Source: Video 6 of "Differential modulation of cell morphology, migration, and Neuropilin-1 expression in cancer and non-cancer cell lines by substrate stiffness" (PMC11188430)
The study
The authors culture human tumoral and non-tumoral cell lines on polyacrylamide hydrogels of 0.15, 3.43 or 80 kPa, coated with poly-L-lysine, and compare cell shape, migration and expression of the receptor neuropilin-1.

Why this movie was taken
It is one of a set of time-lapse recordings of prostate cells on the three stiffnesses. The cells here should be PC-3, a metastatic prostate cancer line, not transfected, 48 h after seeding on 80 kPa gel, a stiffness chosen to resemble prostate tumour tissue. Single-panel phase contrast, with no fluorescent marker. The methods give one image every 20 s for 2 h 30 min, which fits the 450 frames. No clock or scale bar is visible in the frames supplied.

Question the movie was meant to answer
What kinds of membrane protrusion do the cells make on this substrate, and do the cells change shape or position over time?

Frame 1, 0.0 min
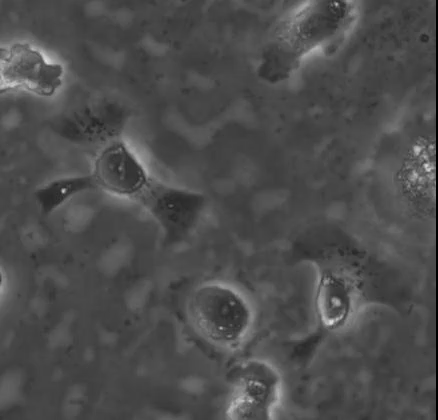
These are isolated PC-3 cells, each pulling on and pushing out over a stiff gel. A cell like this extends its edge by polymerising actin against the membrane, as flat lamellipodia or thin filopodia, while myosin II contracts the cortex and can drive blebs. Poly-L-lysine holds cells by charge rather than as an integrin ligand, so integrin-based grip probably depends on matrix proteins from serum or the cells themselves. In other adherent cells, a gel that resists pulling strengthens adhesions and favours spreading; the recording asks which protrusions form here and whether they reshape or move the cell.

After 48 h the cells are attached but differ widely in shape. One has a compact body and three arms, two of them narrow stalks widening into thin, fan-shaped lamellae that look phase-dark, so it is probably under tension between several anchor points. Another spreads a broad, thin sheet on one side of its body and a short process on the other, suggesting polarity. A third is rounded, with a bright halo marking its thickness, while two near the field's edges have lobed margins that could be ruffles or blebs. A densely granular cell at one side may be stressed or dying. One frame cannot show which edges are advancing.

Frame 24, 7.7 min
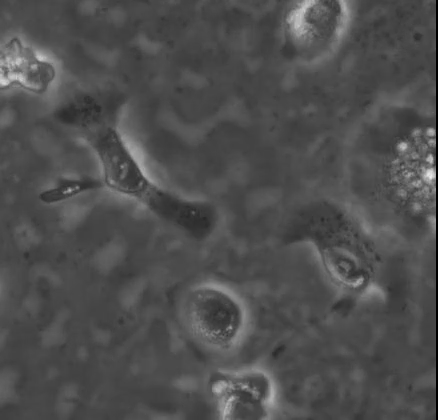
The polarised cell takes a step of mesenchymal-type migration. Its body advances toward the broad lamella while the tip of the opposite process stays anchored for about seven minutes, so the process is drawn out into a thin strand. The slow thinning suggests that the forward pull outpaces release of the rear adhesion. By 7.7 min the middle of the strand is too fine to follow, between a dark stump near the body and a small tip on the gel; focus is soft, so rupture is not established. Between 7.3 and 7.7 min the tip also jumps away from the body by about a third of a cell diameter, toward the lobed neighbour. Its grip on the gel has therefore slipped, perhaps because the neighbour pulls on it or medium flow drags it.

The three-armed cell is resolving its competing anchors. Its side arm collapses from a fan into a spindle, and the body elongates along the axis of the other two, probably as tension is redistributed. The uppermost cell withdraws its lamella between 4 and 5 min and thickens, while the lobed cells reshape their margins within about a minute, without clearly separating ruffles from blebs. The granular cell shows rounded vesicles within a wide, thin skirt, so it is still spread and my suggestion of dying is weaker.

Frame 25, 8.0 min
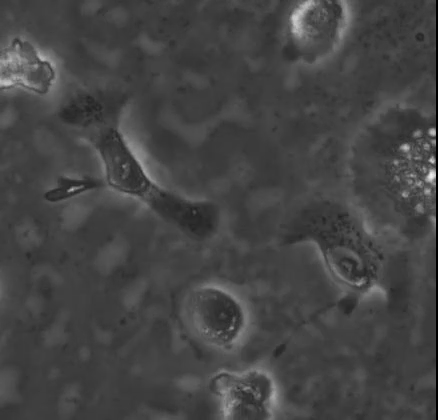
The polarised cell is still tethered to its old rear tip. A fine, straight strand can be followed from the stump behind the body almost to the small tip, clearer now because the focal plane has shifted. The structure fits a retraction fibre, a membrane tether extending from the rear of a migrating cell (PMC11473597), often with an actin core in other cells, drawn out as a cell body advances faster than its rear releases. The strand's straightness suggests that it carries load. The tip holds its new position over these 20 s, so something still resists the pull, either the gel or the lobed neighbour; whether the fibre will detach or break is open.

The three-armed cell's side arm now shows a second short prong, so its collapse may be uneven, with one edge still held to the gel, although sharper focus could have revealed a prong already there. The vesicles and broad skirt of the granular cell are also clearer for that reason. No body displacement beyond the small shift of the whole field is evident in these 20 s.

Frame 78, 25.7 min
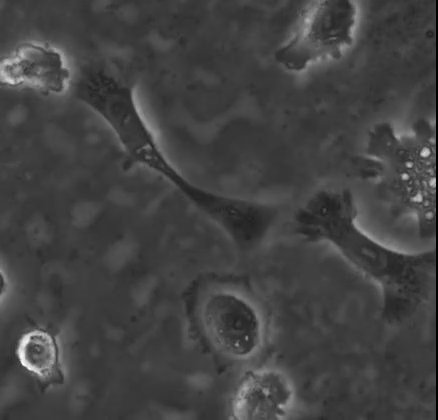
The polarised cell's retraction fibre snaps between 8.0 and 8.4 min, near the body. The far piece springs back and curls toward its tip, which moves on toward the lobed neighbour and lies against its margin by 9.0 min. This sudden recoil after slow thinning fits rupture of a tether under tension. The curled remnant is still there at about 20 min, so the cell has left a piece of itself outside. Its stump is drawn in by about 10.7 min, and the former rear then spreads a new fan, so release probably freed membrane or tension for actin-driven protrusion, and its polarity was less stable than I suggested.

The three-armed cell instead reels in its side arm steadily, from spindle to stub by about 20 min, while its other two ends advance outward. It is now bipolar, with a thinning bridge toward its lower fan, as expected if the remaining adhesions hold against actomyosin tension.

The rounded cell pushes out a thin, serrated skirt, probably lamellipodial. The granular cell does the reverse: its broad lamella splits into separate lobes from about 17 min, presumably retracting between residual adhesions. A newcomer enters, sends out short lobes, then rounds up within about nine minutes, keeping a small tail. Cortical contraction with adhesion loss would explain this; mitotic rounding is possible, but no chromosomes are seen.

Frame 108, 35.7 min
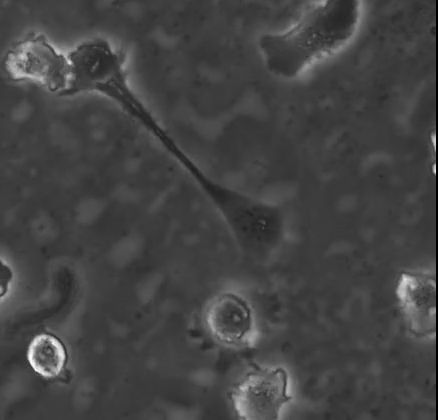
The polarised cell loses its grip at one end and snaps into a compact body. Its ribbed fan narrows over about five minutes into a spindle pulled taut against the gel. The tip comes free after 34.4 min, is already drawn well inward at 34.7 min, and by 35.1 min the whole process is gone, leaving a thick, bright cell near the former body. The tip travels inward with the process and no tether is left, so adhesion failure under actomyosin tension is more likely than membrane rupture. A few dark granules stay on the gel beneath the lost process; they could be cell residue or gel texture.

The three-armed cell instead holds both ends. Its stub is absorbed by about 29 min, and its body gathers into the upper end, which touches the lobed neighbour from about 31 min. The lower fan stays attached while the bridge thins and lengthens, as in a cell whose rear has not yet released.

The rounded cell's skirt shrinks to scattered patches as its body contracts, so that protrusion was transient. The granular cell pulls in its lobes and leaves the field, while the uppermost cell broadens a smooth lamella. The newcomer stays round without dividing, so mitosis remains unproven.

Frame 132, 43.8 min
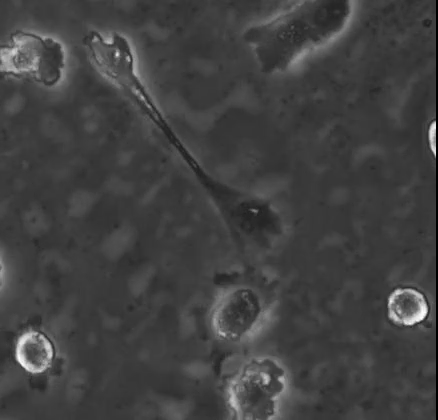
The cell that lost its ribbed process at 35.7 min now gives up most of its remaining spread area. It draws from a lobed, partly flat body through an angular form into a bright sphere by 43.8 min. Its corners yield one by one over about eight minutes, so adhesions probably fail stepwise as cortical tension rises; mitotic rounding remains possible, but no chromosomes are resolved.

The three-armed cell separates from its lobed neighbour between 38.4 and 39.8 min. Its upper end narrows and retreats toward the lower end, which holds its place while gathering into a denser, darker mass. This weakens my view of the lower fan as a rear awaiting release: the upper anchor yielded first. The contact was evidently weak, and the neighbour keeps extending a lobe into the gap rather than withdrawing.

The central rounded cell sends out radial spikes, then ragged thin patches whose most prominent position shifts around its edge. It becomes oval without settling on one front, suggesting local actin-driven protrusion without stable polarity.

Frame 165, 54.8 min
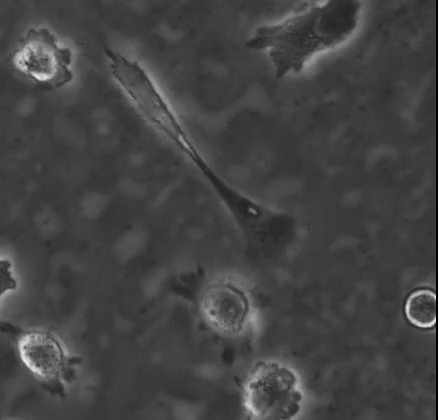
The central rounded cell finds a direction. Its thin protrusions cluster on the side nearer the side-by-side neighbours from about 47 min, and its body shifts that way by roughly half a diameter while a few small patches persist elsewhere. My earlier view that it lacked a stable front now looks too strong; local actin assembly on one side, with traction through those patches, could be moving it.

The bipolar, formerly three-armed, cell redistributes its contents. Its upper fan loses one corner by about 51 min and tapers to a point that largely holds its place, while the thick region lengthens into the bridge. The dense lower mass flattens into a broad, serrated lamella, so that end has resumed protruding and is probably becoming the front.

The lobed neighbour rounds up by about 47 min but keeps a scalloped skirt, so contraction is not full detachment. The lower-left cell elongates and extends processes at both ends. The bright sphere remains single; its apparent move is a field shift.

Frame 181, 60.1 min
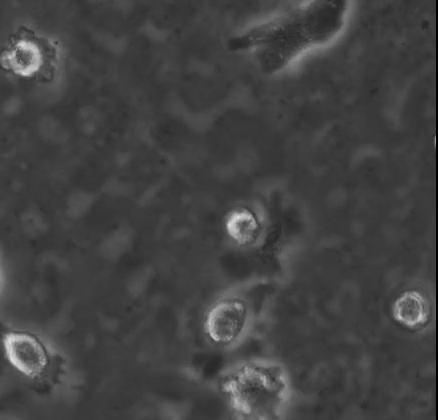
The bipolar cell releases its upper anchor and recoils toward the lower lamella, supporting my suggestion that this end had become the front. Within a single 20-s interval, between 55.5 and 55.8 min, the upper end jumps toward the lamella and the cell loses about two-fifths of its length, collapsing from a long, thin fan into a thick, bright ovoid with a short trailing spike. The spike is gone within a few minutes, while the body draws in more slowly and rounds up against the lamella by about 59 min. A first step this fast fits stored actomyosin tension acting after adhesion failure better than crawling. The gel-bound lamella stays put as the body arrives, then becomes more lobed, so its adhesions held and its edge probably still extends by actin assembly.

The central rounded cell withdraws the patch facing its left-hand neighbours by about 58 min, shifts by about half a diameter the other way and puts out thin patches nearer the recoiled cell. The direction I gave it was therefore short-lived. The detached-looking sphere still does not divide.

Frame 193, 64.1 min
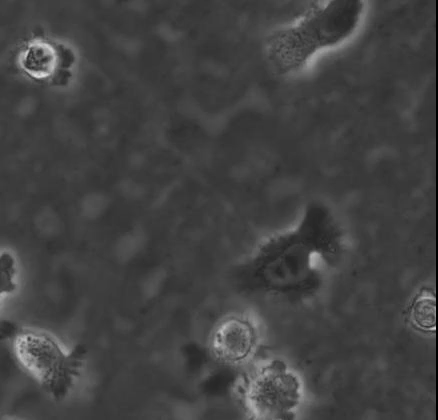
The recoiled cell respreads within minutes, showing that its rounding was reversible. Its bright body sinks into the adherent lamella between 60.1 and about 62 min, too fast for slow crawling. Relaxing cortical tension, traction from the lamella and membrane stored during rounding probably combine to flatten it. By 62.8 min an oval nucleus with dark, nucleolus-like bodies is visible, as expected of an interphase cell. Two fans then widen in opposite directions, with concave edges between them suggesting tension between anchors. The bright knob in one concavity could be a bleb, thick cytoplasm or phase halo.

The central rounded cell loses its patch facing that cell by about 62 min, keeps those on the opposite side and shifts slightly that way, its third change of direction. The sphere awaiting division instead sends out small pointed lobes from 60.8 min, so "detached-looking" was too strong and mitosis less likely. The lower-left cell enlarges a ribbed fan, while the uppermost cell withdraws its pointed prong.

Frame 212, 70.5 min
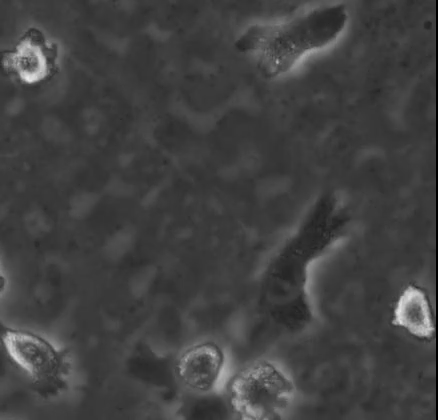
The respread cell turns its spreading into a new polarity axis. Its lower edge advances while the leftward fan gradually withdraws, so by 70.5 min it is a flat band between the upper fan and a new lower lobe. Actin assembly probably extends the lower lobe as the side adhesions let go. The bright knob shrinks over several minutes into a smooth concave border, so residual thick cytoplasm with its halo is likelier than a bleb, which usually retracts within a minute or two. The border's arc suggests tension between the two anchored ends.

The central rounded cell keeps its direction this time. Its thin patches advance and enlarge, and its body follows by nearly a diameter, beyond the field shift, as expected if lamellar traction pulls a poorly spread body.

The rounded cell beyond the concave border becomes angular with pointed corners, probably local attachments under tension, and does not divide. The uppermost cell regrows a prong from about 65 min, then draws in its opposite end by 70.5 min.

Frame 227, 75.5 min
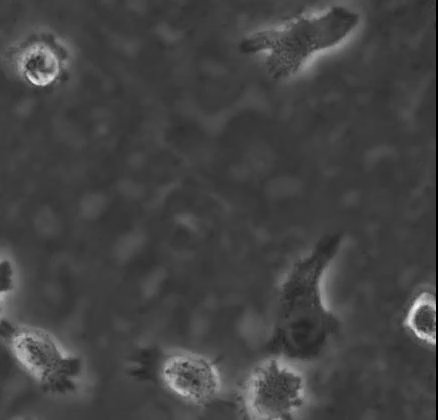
The respread cell nearly completes a step of mesenchymal-type migration, confirming its lower end as the front. That serrated edge advances steadily, and the nucleus, recognisable by its dark nucleolus-like bodies, follows it. Meanwhile the upper fan narrows and splits into separate prongs that hold their place until 73.8 min, probably the last adhesions under tension. They then give way, and the rear draws in over less than two minutes to a single blunt taper, which is still extended. This is slower than its earlier recoil, so adhesions probably release piecemeal while actomyosin pulls the rear forward. Bright bodies gather in the stalk before release; they could be vesicles or folded membrane.

The oval cell beside the lobed one behaves similarly on a smaller scale: its thin patch extends and divides into finger-like lobes, and its body shifts about half a diameter toward them.

From 74.8 min a focus change alters every cell's texture, so the rounder outline of the angular cell at the field's edge is not secure evidence that its corners have retracted.

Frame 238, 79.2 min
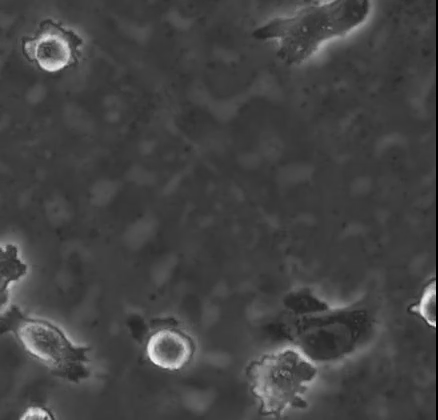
The migrating cell snaps in the last of its rear. The tapered stalk is still extended at 75.8 min, but by 76.2 min it is a crumpled knob against the body. A recoil within about 20 s suggests that the last adhesions failed together under actomyosin tension. The bright bodies in the knob fit membrane folded by the collapse, though vesicles remain possible. Over the next three minutes the knob flattens into a dark lobe while the cell spreads sideways to the right and its nucleus shifts that way. Probably actin assembly is turning its axis, perhaps because the lobed neighbour lies close to its former front.

The oval cell rounds into a bright sphere by about 77.5 min, yet moves left by most of a diameter beyond the field shift. Its thin patches shift up and left, so it probably keeps traction while its cortex contracts. The right-edge cell retains a pointed prong, so it has not fully rounded.

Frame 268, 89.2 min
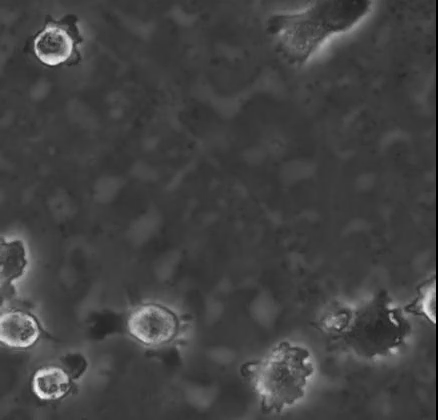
The migrating cell turns rightward after first spreading both ways. By about 84 min it lies as a flat band with fans at each end, arching around the lobed neighbour. Its left half narrows from about 88 min and collapses into a bright, folded knob between 88.9 and 89.2 min, while the right end holds near the edge cell, again fitting rear adhesions failing under stored actomyosin tension.

The lower-left cell recoils in the same 20 s. It flattens into a tapered spindle, then rounds at once, leaving a thin thread, probably a retraction fibre. A round newcomer's thin patch had just reached its tip, so contact-induced retraction is possible. Two distant cells letting go together could instead reflect a shared jolt, but the other cells and the gel show no jump, so chance is as likely.

The oval cell advances further toward its left-hand patches until about 84 min, then slows. A faint dark bar crosses it from about 83 to 86.5 min and it later lengthens across that axis. This could be a metaphase plate followed by anaphase, but respreading is equally plausible; no furrow is visible. The uppermost cell withdraws its prong, then rebuilds a broad fan.

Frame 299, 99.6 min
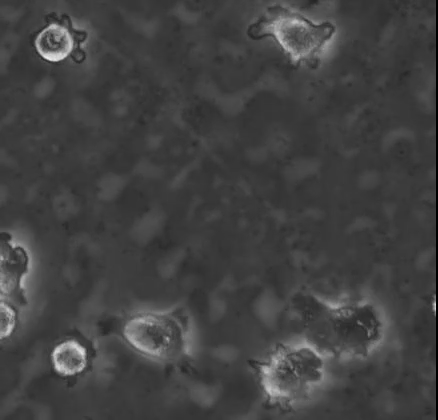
The migrating cell reverses its axis again. Its collapsed left end flattens back into the body by 90.9 min and sends a lobe left by 92.5 min, then broadens into a lamella while the right end withdraws from the edge cell, leaving short prongs. Membrane and tension freed by recoil probably feed this respreading, so the rightward turn did not last.

The uppermost cell pulls in its far end between 92.5 and 96.2 min. It becomes compact with knobbed arms, suggesting stepwise adhesion release under actomyosin tension.

The newcomer's body advances over its thin patch by most of a diameter by 92.5 min, then slips back by about a third of a diameter and stalls as short protrusions surround it, as if traction needed one dominant front. The recoiled lower-left cell loses its thread and drifts away, still round. The oval cell stays single and spreads a thin skirt, favouring respreading over division. The upper-left cell shifts its short lobes from side to side without moving.

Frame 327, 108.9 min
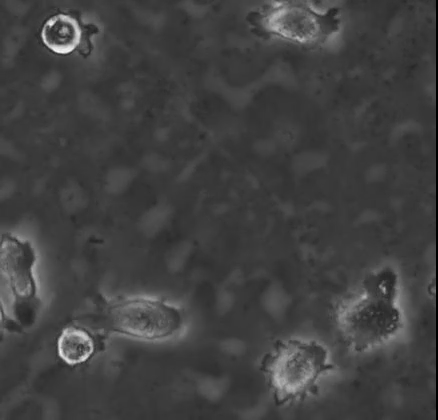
The oval cell commits to a leading edge. Its small left-hand patch widens into a broad, thin lamella by about 106 min, while its opposite prongs withdraw between 102.6 and 106 min. The body flattens, elongates and follows the lamella beyond the field shift, still as a single cell, so division looks even less likely. Actin assembly ahead, with adhesion release behind, would explain this coupling. The lamella reaches the round newcomer, then frays into ribs and shortens; contact may be limiting it, but the newcomer neither spreads nor recoils.

The migrating cell abandons the leftward lamella I described last time. That sheet frays and retracts, opening a gap from the lobed neighbour, while a dark, rounded lobe grows upward from its far end after 105.9 min. Front and rear exchange again, probably because competing protrusions share limited membrane and contractile tension. The neighbour loses its broad lobes on the facing side and stays put with short spikes all round. The left-edge cell spreads a downward fan by 101.2 min and keeps it.

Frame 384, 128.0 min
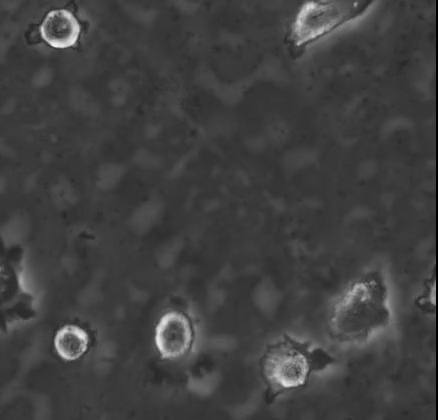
The oval cell reverses its polarity, so my view that it had committed to a leftward front was too strong. Its lamella first passes the round newcomer by 112 min, so contact did not stop it, but the opposite end sends out lobes and the cell is stretched between the two. Between 118.3 and 121.6 min the left process collapses, and by 124.9 min the body is bright and rounded, displaced toward the surviving lobes. Adhesions at the former front probably failed under actomyosin tension, turning it into a rear.

The uppermost cell behaves similarly. It thins into a spindle as its right end extends, then loses its left point after 124.9 min and thickens; the prong on its lower side persists as the remaining anchor.

The migrating cell tapers its upper lobe into a point, then blunts it by 128 min with little net movement. Its neighbour rounds further while keeping one broad lobe facing it. The upper-left cell switches its main lobe from right to left without travelling.

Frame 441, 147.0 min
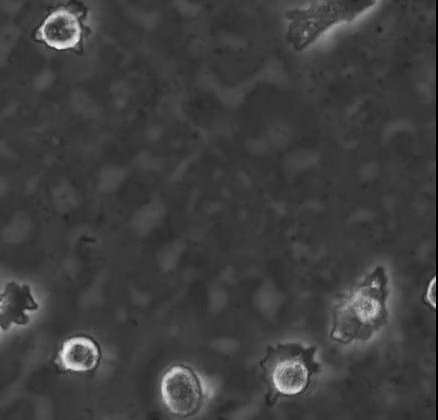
The oval cell completes its reversal, confirming that the surviving lobes became its front. Its thin lower lamella keeps renewing itself, probably by actin assembly, while the small patch at the opposite end shrinks. The body stretches into a teardrop by about 140 min, then the tapered rear draws in between 143.7 and 147 min. The cell becomes a compact oval, more than a body length from where it started; as in earlier steps, slow loading and quick rear release fit actomyosin tension outlasting adhesion.

The uppermost cell respreads, turning from bright and thick to flat and granular as its remaining prong widens into a serrated fan, so its earlier contraction was reversible. The right-edge cell does the opposite, rounding between 131 and 134.3 min.

The migrating cell draws out a pointed upper prong but hardly travels. Its neighbour withdraws the lobe facing it and builds a broad fan on its upper side. The round newcomer's short protrusions switch sides repeatedly, with little displacement.

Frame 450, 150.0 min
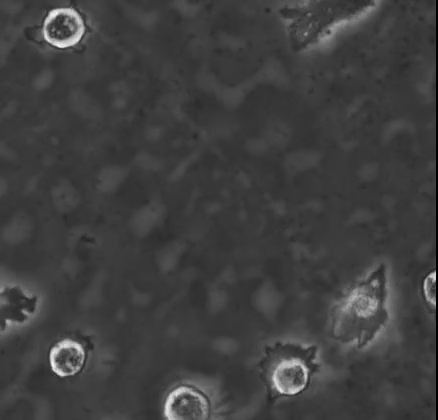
The cells keep sampling the gel with thin protrusions until the recording ends, but only some convert that into movement. The round newcomer glides left by about a quarter of its diameter, over its small left-hand patch. The ragged patch appearing on its upper right from about 148.3 min lies at the edge of its former footprint, so it could be adherent membrane uncovered by the body rather than a new front. The oval cell continues downward, leaving fine ribs on its right; these could be retraction fibres or folds of a thin lamella. The upper-left cell extends its left lobe while its opposite ones shrink, yet its body barely moves.

The migrating cell sharpens its upper prong and sends a point downward with little travel.

Overall, thin serrated lamellae, lobes and tapering processes dominate, with no clear blebs. Shape changes constantly, while displacement comes in intermittent, often reversed steps, probably limited by how long adhesions resist actomyosin pull.

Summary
PC-3 cells on this stiff gel move by coupling protrusion, adhesion and contraction. Actin assembly probably spreads thin lamellae, actomyosin loads the adhesions behind them, and sudden release lets the rear recoil.

The polarised cell drew out a tether, probably a retraction fibre, that was intact at 8.0 min and had snapped by 8.4 min, leaving a curled remnant beside the lobed neighbour. It lost its later ribbed process between 34.4 and 35.1 min. The three-armed cell absorbed one arm by about 29 min and stretched into a long bridge at 35.7 min. Its upper end recoiled within 20 s at 55.5–55.8 min, and the rounded cell respread from about 62 min. It then advanced behind a serrated front to about 75 min, turned right by 84 min, and reversed by 99.6 min. The central oval cell moved left, lost that front around 118–125 min, and moved downward until 150 min. Other cells remained round and extended short lobes with little travel. No division was seen, and contacts between cell bodies did not last.

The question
The movie answers the shape and position question clearly, but protrusion type only partly. Cells make thin serrated lamellae, broad fans, lobes, short spikes and tapering processes that often mark old anchors (0.0, 35.7 and 70.5 min). A likely retraction fibre appears at 8.0 min. The rounded knobs on the upper cells at 99.6 min could be blebs or small lobes; phase contrast without an actin marker cannot decide.

Shapes change within minutes. The formerly three-armed cell travels several body lengths between 0.0 and 150.0 min, and the oval cell also relocates, while others mostly reshape in place. One stiffness and one field cannot show whether the gel causes this behaviour.

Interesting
First, recoiled cells respread within minutes (55.8–64.1 and 89.2–92.5 min). Recoil may free membrane and lower tension, priming new protrusion; in neutrophils, membrane tension limits actin assembly (PMC4900667). I am sure of the sequence but not the cause. Imaging a membrane-tension probe with labelled actin, or triggering release by laser-cutting the rear, would test it.

Second, fronts become rears: the oval cell reverses at 118–128 min, and the migrating cell repeatedly changes axis. Weak, short-lived adhesion on poly-L-lysine could destabilise polarity. The reversals are clear; the explanation is a guess. Comparing poly-L-lysine with fibronectin at 80 kPa, with labelled paxillin and traction force microscopy, would test it.

Third, release may not always be the cell's own doing. The tether's tip slid away from its cell, toward a neighbour, before the fibre snapped (7.3–8.4 min), and two distant cells recoiled in the same 20 s (88.9–89.2 min). A neighbour's pull, medium flow or chance could explain these. My confidence in the timing is high, in the cause low. Tracer beads in the medium and traction maps would separate them.

Fourth, more cells look round at 150.0 min than at the start, although some still spread. This could be chance in a small, changing population, rising contractility, or stress from light or medium. My confidence is low. Varying light dose, adding viability dye and checking unilluminated fields would separate these; myosin inhibition would test contractility.

